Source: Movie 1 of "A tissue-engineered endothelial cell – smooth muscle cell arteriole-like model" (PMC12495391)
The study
The authors seed human brain vascular smooth muscle cells, then human umbilical vein endothelial cells (GFP-HUVECs), into a channel about 150 µm wide in collagen I gel, and test the structure and function of the resulting vessel.

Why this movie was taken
It is one of eight movies of vessels perfused with sinusoidal flow (1 Hz, mean wall shear stress 20 dyne/cm², peak-to-peak amplitude 5, 10, 15 or 20), in uncrosslinked or genipin-crosslinked gel. The file carries no condition label; from the numbering it is probably uncrosslinked gel at amplitude 5, but this is unsure. Single panel, phase contrast, mid-plane, 10× objective, recorded at 10 frames per second; no fluorescent marker is shown. The printed clock runs from 00:00 to 00:05, probably minutes:seconds. Blue and green lines are an overlaid grid; a small label on one grid interval seems to read 100 µm, but is hard to read.

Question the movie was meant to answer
Does the vessel's inner diameter change during pulsatile flow, and if so, by how much and with what timing?

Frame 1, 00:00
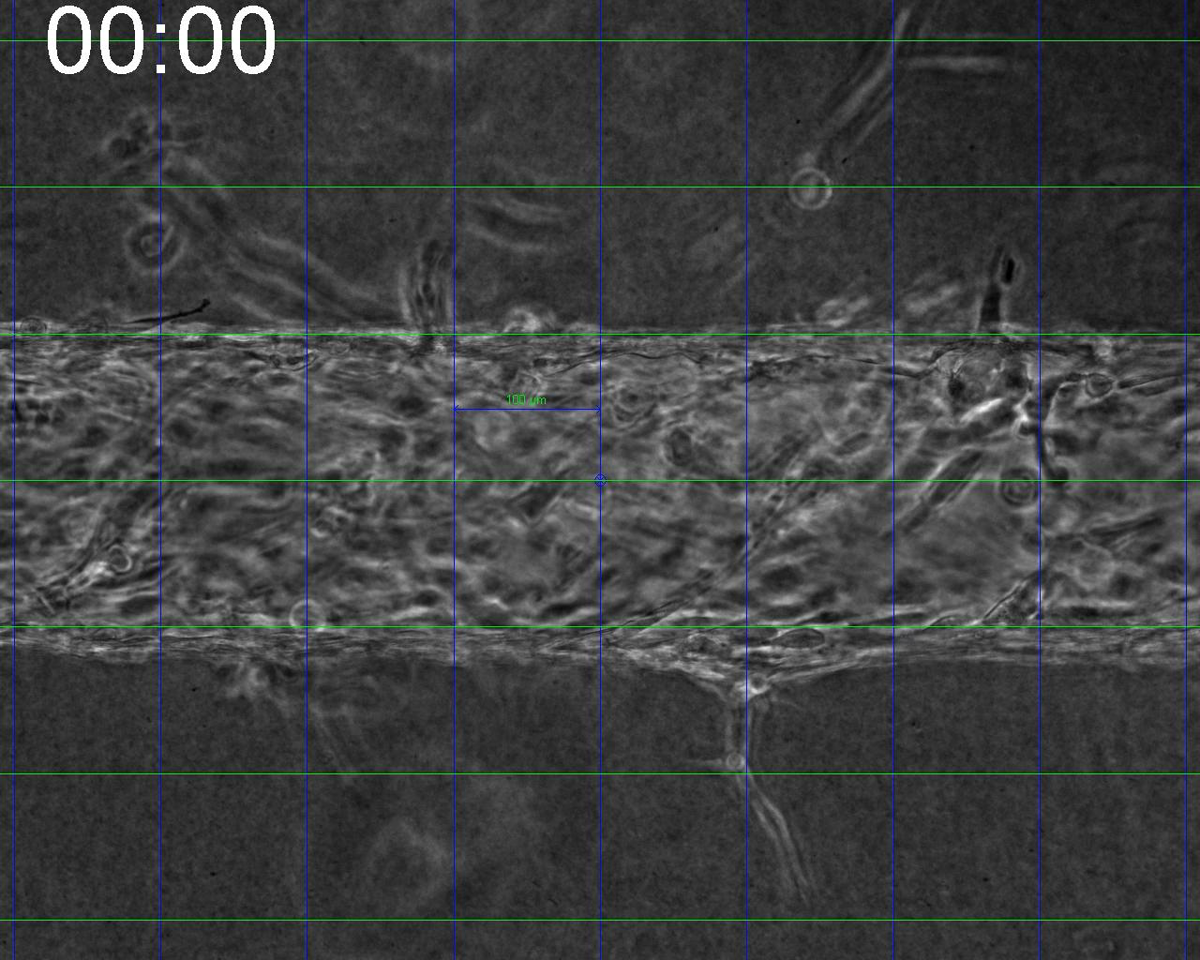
This is a small artificial arteriole: an inner sheet of endothelial cells facing the flow, smooth muscle cells outside it, and collagen I gel serving as the surrounding tissue. In a real arteriole, muscle tone sets the diameter and the endothelium senses shear and signals the muscle to relax or contract. Each pressure pulse also stretches the wall passively, to an extent set by the stiffness of wall and matrix. The experiment probes mainly this fast, passive part: at 1 Hz, five seconds covers about five pulses, probably too short for much shear-induced change in muscle tone.

The cells have built a continuous wall, seen edge-on as thin, layered bands along both sides of an open lumen. If the grid interval is 100 µm, the lumen is roughly 190–200 µm across, wider than the nominal channel, so the gel has probably yielded to cell remodelling or pressure. Between the bands, elongated cells on the near or far wall lie lengthwise or obliquely; phase contrast cannot tell muscle from endothelium. Some cells have invaded the gel, most clearly as a branch whose base draws the lower wall outward into a cone, suggesting traction or sprouting. This single frame cannot show the pulse phase or whether the wall moves.

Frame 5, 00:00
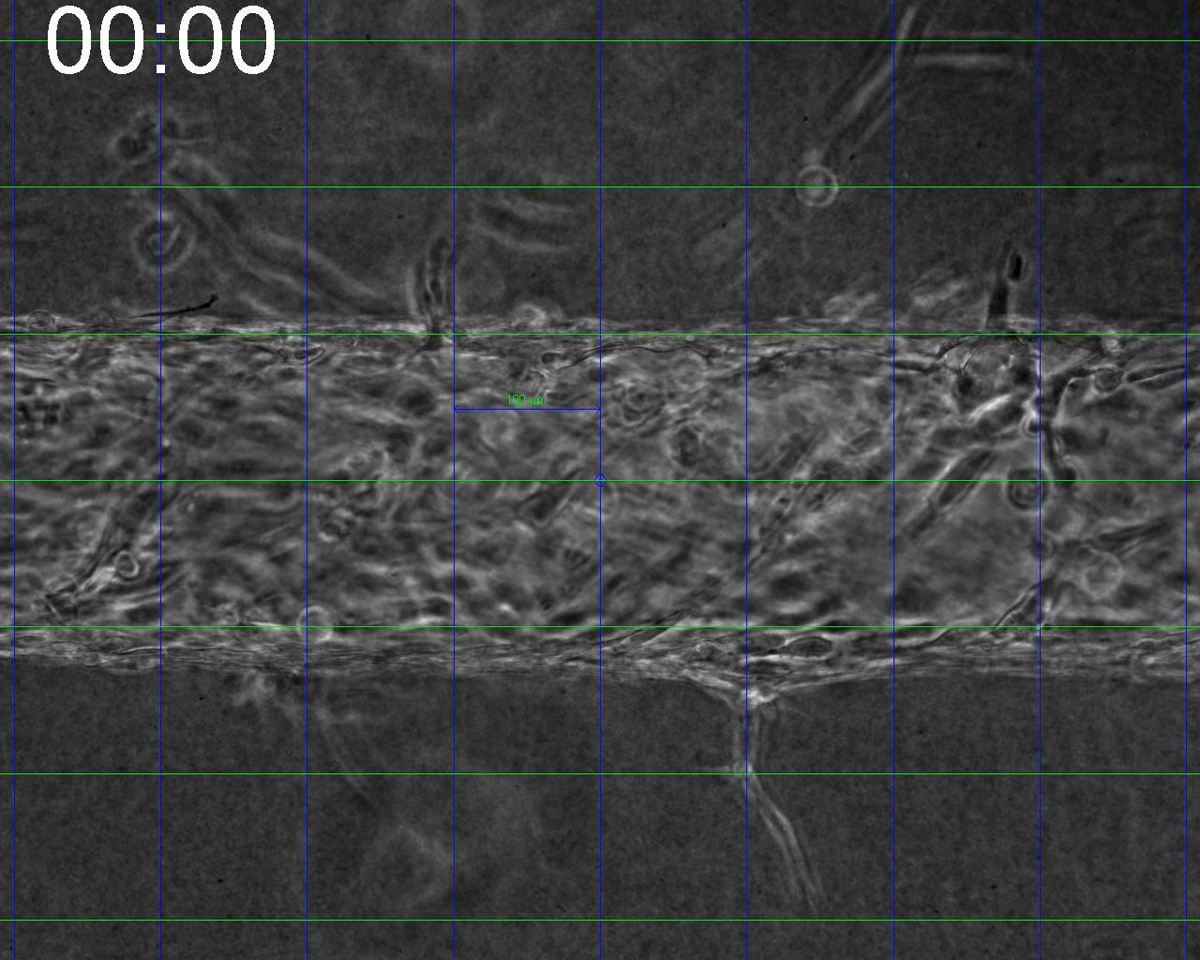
The vessel is distending as pressure probably rises within a pulse. After a brief pause, perhaps with slight narrowing, the two cell walls move apart, mostly in the second half of this roughly 0.4 s interval. Each wall moves outward by several micrometres, so the lumen widens by very roughly 10 µm, or about 5%, if the grid interval is 100 µm. Opposite wall motions rule out simple stage drift.

The collagen is carrying part of the load: the branch below the vessel moves outward with the wall, while a rounded body deeper in the gel on the other side moves less than its nearby wall, as expected when strain fades with distance. Wall and gel also shift together along the vessel axis, probably through pressure or flow drag, although some stage motion could contribute.

Cells keep their shapes and attachments, and the widening is too fast for ordinary smooth muscle relaxation, so passive elastic stretch is the likeliest cause. Recoil has yet to be shown.

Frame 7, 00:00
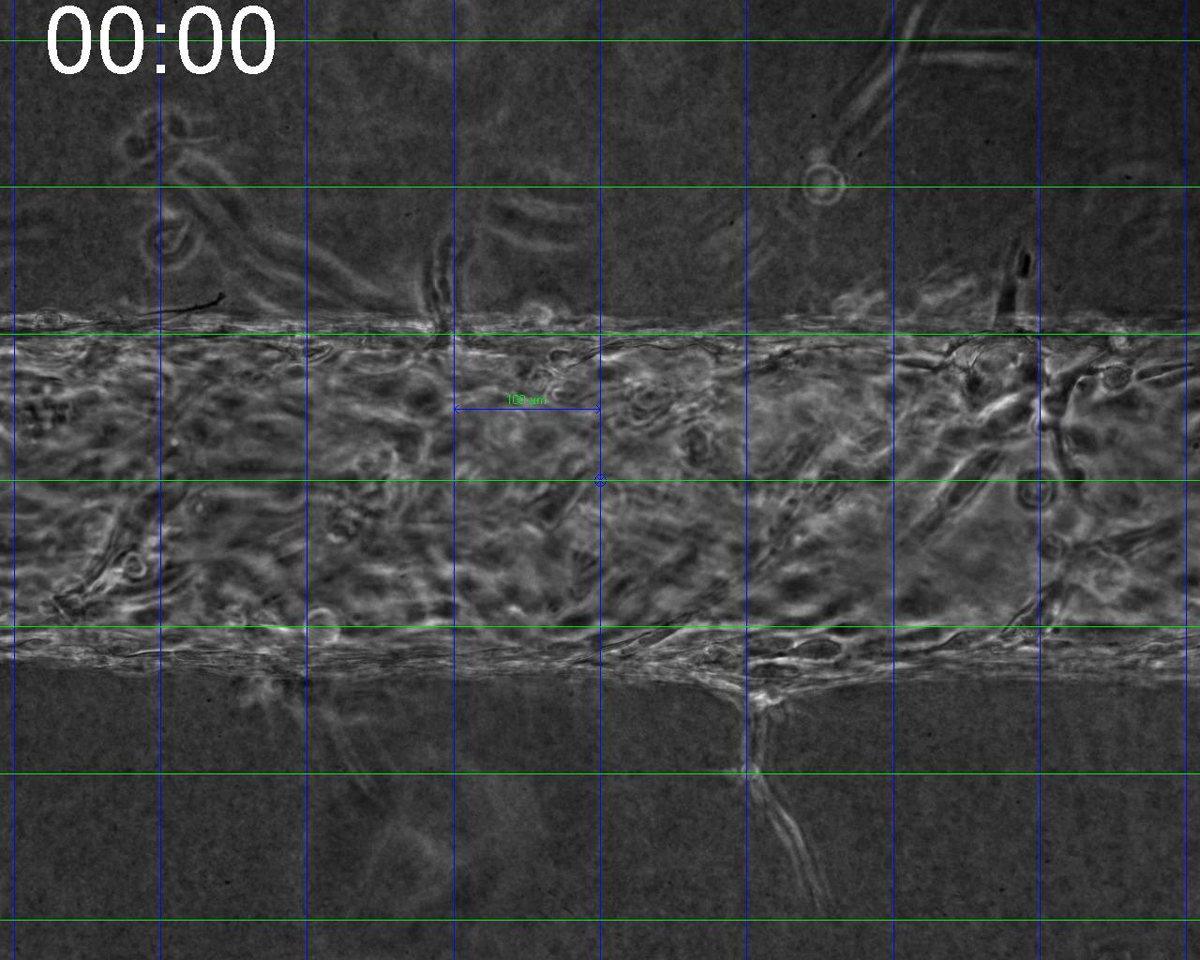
The pulse finishes stretching the vessel, and the wall reaches its peak. Over roughly 0.2 s each wall moves outward by only about another 2 µm, so the lumen gains about 4 µm (2%). Nearly all of this comes in the first 0.1 s; in the last 0.1 s the walls are almost still, so the pressure load and the elastic pull of wall and gel are probably close to balance there. Counting from where the widening began, expansion took about 0.4 s, plausible for the rising half of a 1 Hz cycle.

The tissue is also carried about 5–6 µm along the vessel axis, again mostly in the first half. This slide still creeps on while the walls hold, so axial motion seems to peak slightly later than widening. The branch below moves along with the wall, and the rounded body in the opposite gel moves nearly as far (4–5 µm), so the gel slides largely as one block; stage motion could still contribute.

The conical branch base stays attached, so cell–matrix contacts hold under load. Cell shapes barely change, still favouring passive stretch; recoil remains unseen.

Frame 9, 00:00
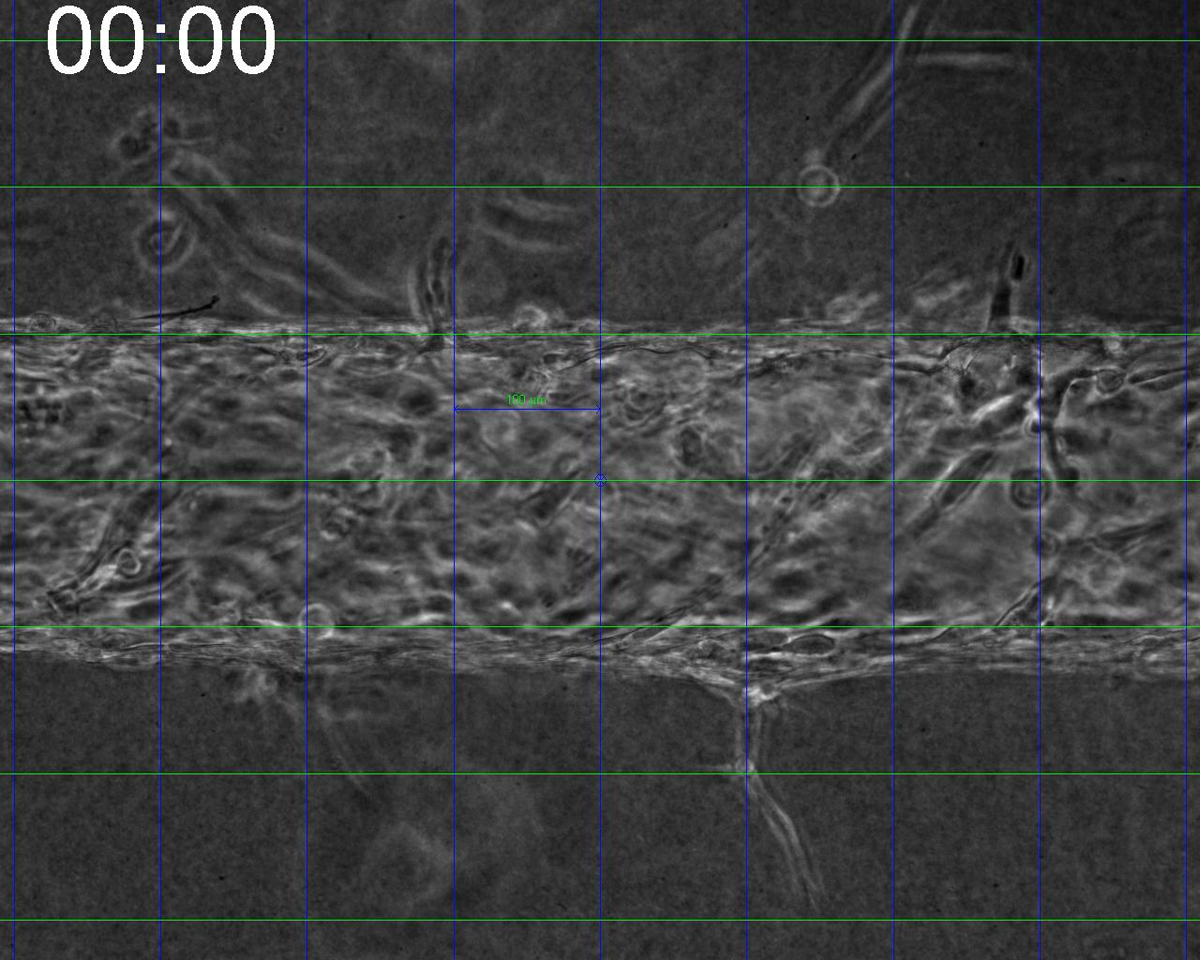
The vessel has passed peak stretch and recoils, the step missing so far. Both cell walls move inward from the start and faster in the second 0.1 s, by roughly 3 µm above and 4–5 µm below, narrowing the lumen by about 7 µm (3%). This undoes a little under half of the earlier widening. The rise lasted about 0.4 s and the near-still peak only about 0.1 s, fitting a smooth 1 Hz pressure wave rather than a held pressure.

As pressure probably falls, energy stored in the stretched collagen and cell layers likely pulls the wall back. The lower branch retracts with its wall, while the rounded body deep in the opposite gel moves inward only about 1 µm, less than half as far as the nearby wall, so the matrix takes up the recoil over distance. Such prompt reversal, with cell shapes kept, favours passive elasticity over muscle contraction.

Wall and gel cells also shift back about 3–4 µm along the axis, almost equally, so whole-gel or stage motion probably dominates that component over local wall drag.

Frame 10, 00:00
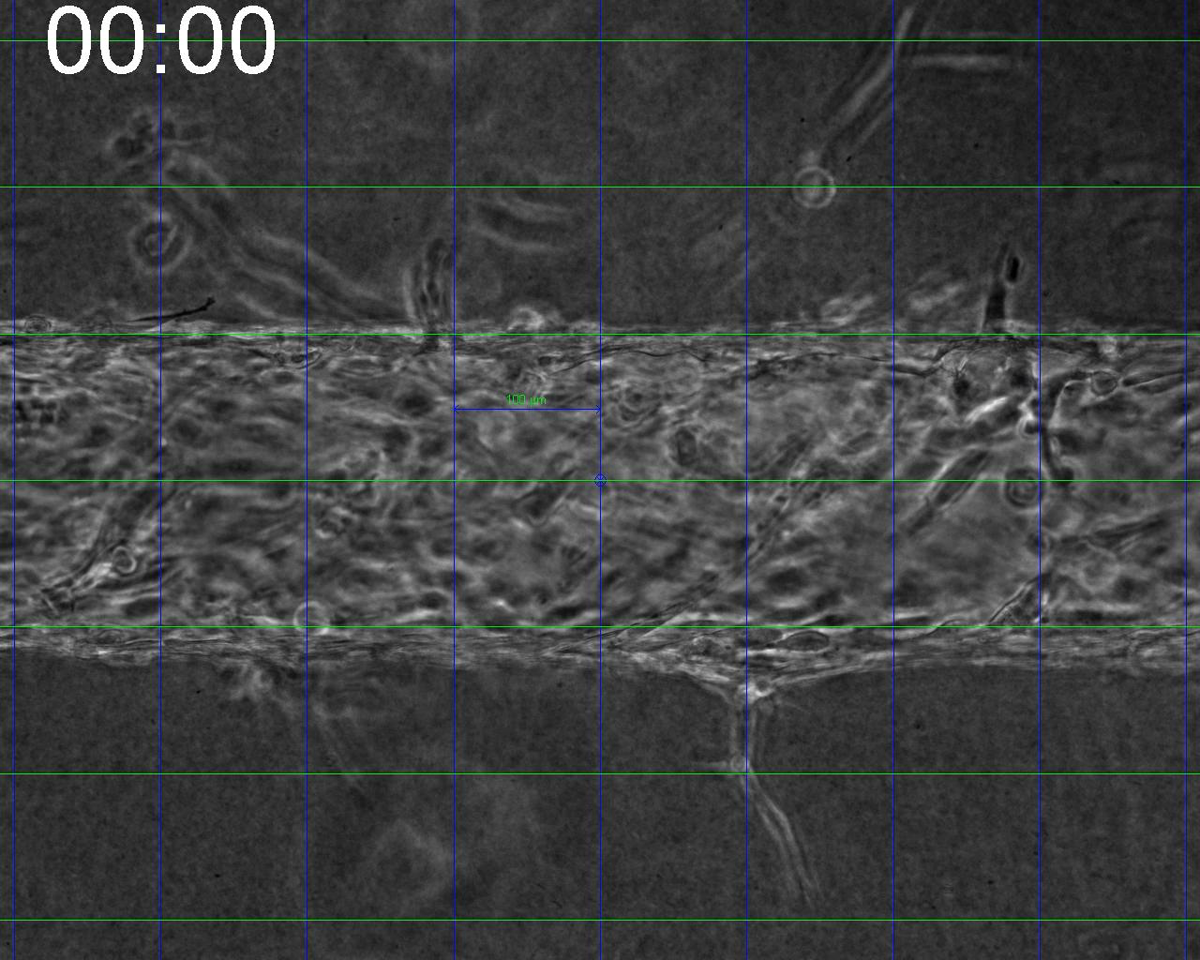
The vessel is still recoiling, probably as pressure continues to fall within the first cycle. Both cell walls move inward by about 2–3 µm, so the lumen narrows by roughly another 4–5 µm (about 2%) if the grid interval is 100 µm. Added to the earlier recoil, this recovers well over half of the roughly 15 µm widening estimated so far. Full return, and whether the next pulse repeats it, have yet to be shown.

Strain again seems to fade into the collagen: the lower branch is drawn inward with its wall, whereas the rounded body deep in the opposite gel moves inward only about 1 µm. An oval cell embedded in the lower wall keeps its outline, and the branch base stays attached, so the layers move together without visible slipping. This still fits passive elastic recoil.

Wall and gel cells also travel about 3–4 µm along the axis, nearly equally, so bulk gel or stage motion still best explains that component.

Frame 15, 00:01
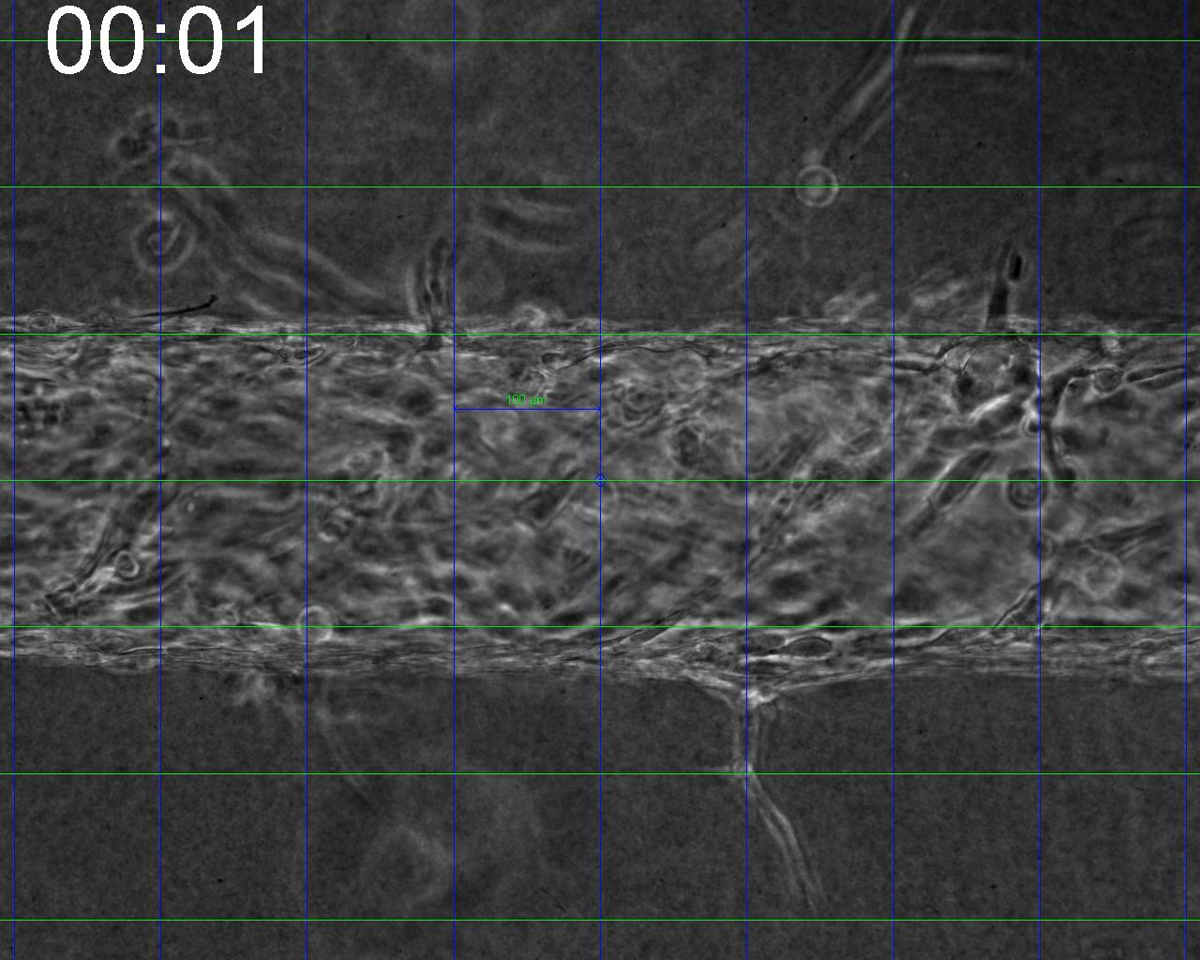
The vessel finishes its first recoil and begins a second stretch, showing that the dilation repeats. Both walls creep inward for about 0.2 s, turn around, then move apart. Over the whole interval the lumen gains very roughly 8–9 µm (about 4%) if the grid interval is 100 µm; the lower wall appears to move more than the upper. The turnaround comes about 1 s after the previous widening began, matching the 1 Hz drive and supporting passive, pressure-driven stretch rather than active changes in muscle tone.

The lower branch again moves outward with its wall, while the rounded body deep in the opposite gel moves less than the nearby wall, as expected if the collagen takes up strain locally. The oval wall cell keeps its outline as it rides outward.

The axial shift reverses too: tissue slides one way during recoil and back during stretch. This makes random stage drift, which I left open earlier, unlikely; the pulse probably rocks the whole gel or device.

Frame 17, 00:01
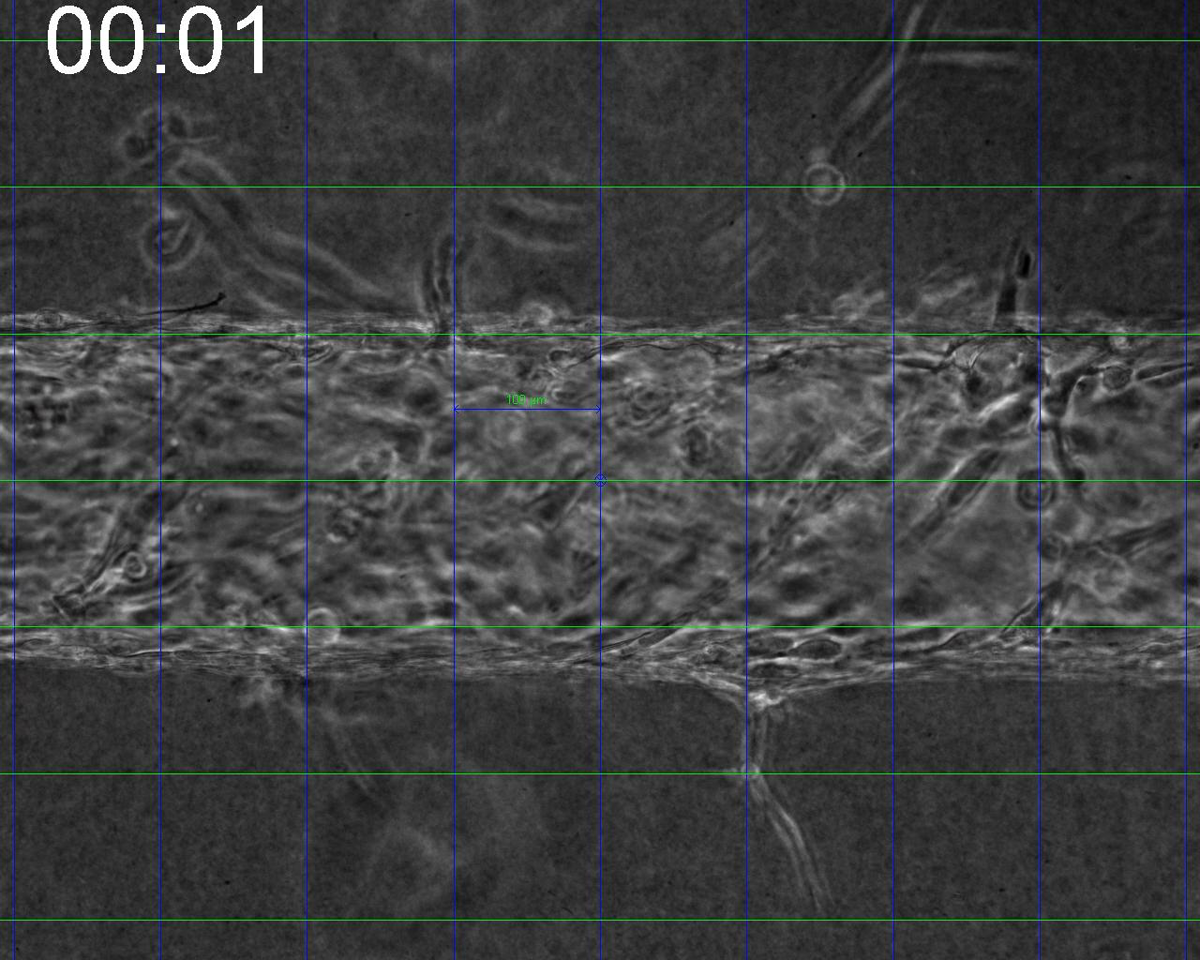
The vessel completes the rising half of its second stretch and reaches its peak, as it did in the first pulse. Over about 0.2 s the walls separate by roughly another 4 µm (2%), nearly all of it in the first 0.1 s; then they stay almost still. The two walls now share the widening about equally, roughly 2 µm each, whereas the lower wall moved farther in the preceding part of the rise. The total rise in this pulse, about 15–16 µm, matches the first, so the wall and gel have been loaded to the same stretch again.

The collagen again takes up strain: the rounded body deep in the upper gel moves outward about 1–1.5 µm, less than the nearby wall. Along the axis, wall cells and the branch base travel about 5–6 µm and that body 4–5 µm, so motion of the gel as a block probably dominates. This slide continues by 1–2 µm while the diameter holds, so it lags the widening slightly.

The oval wall cell and the branch attachment look unchanged, consistent with repeatable passive stretch.

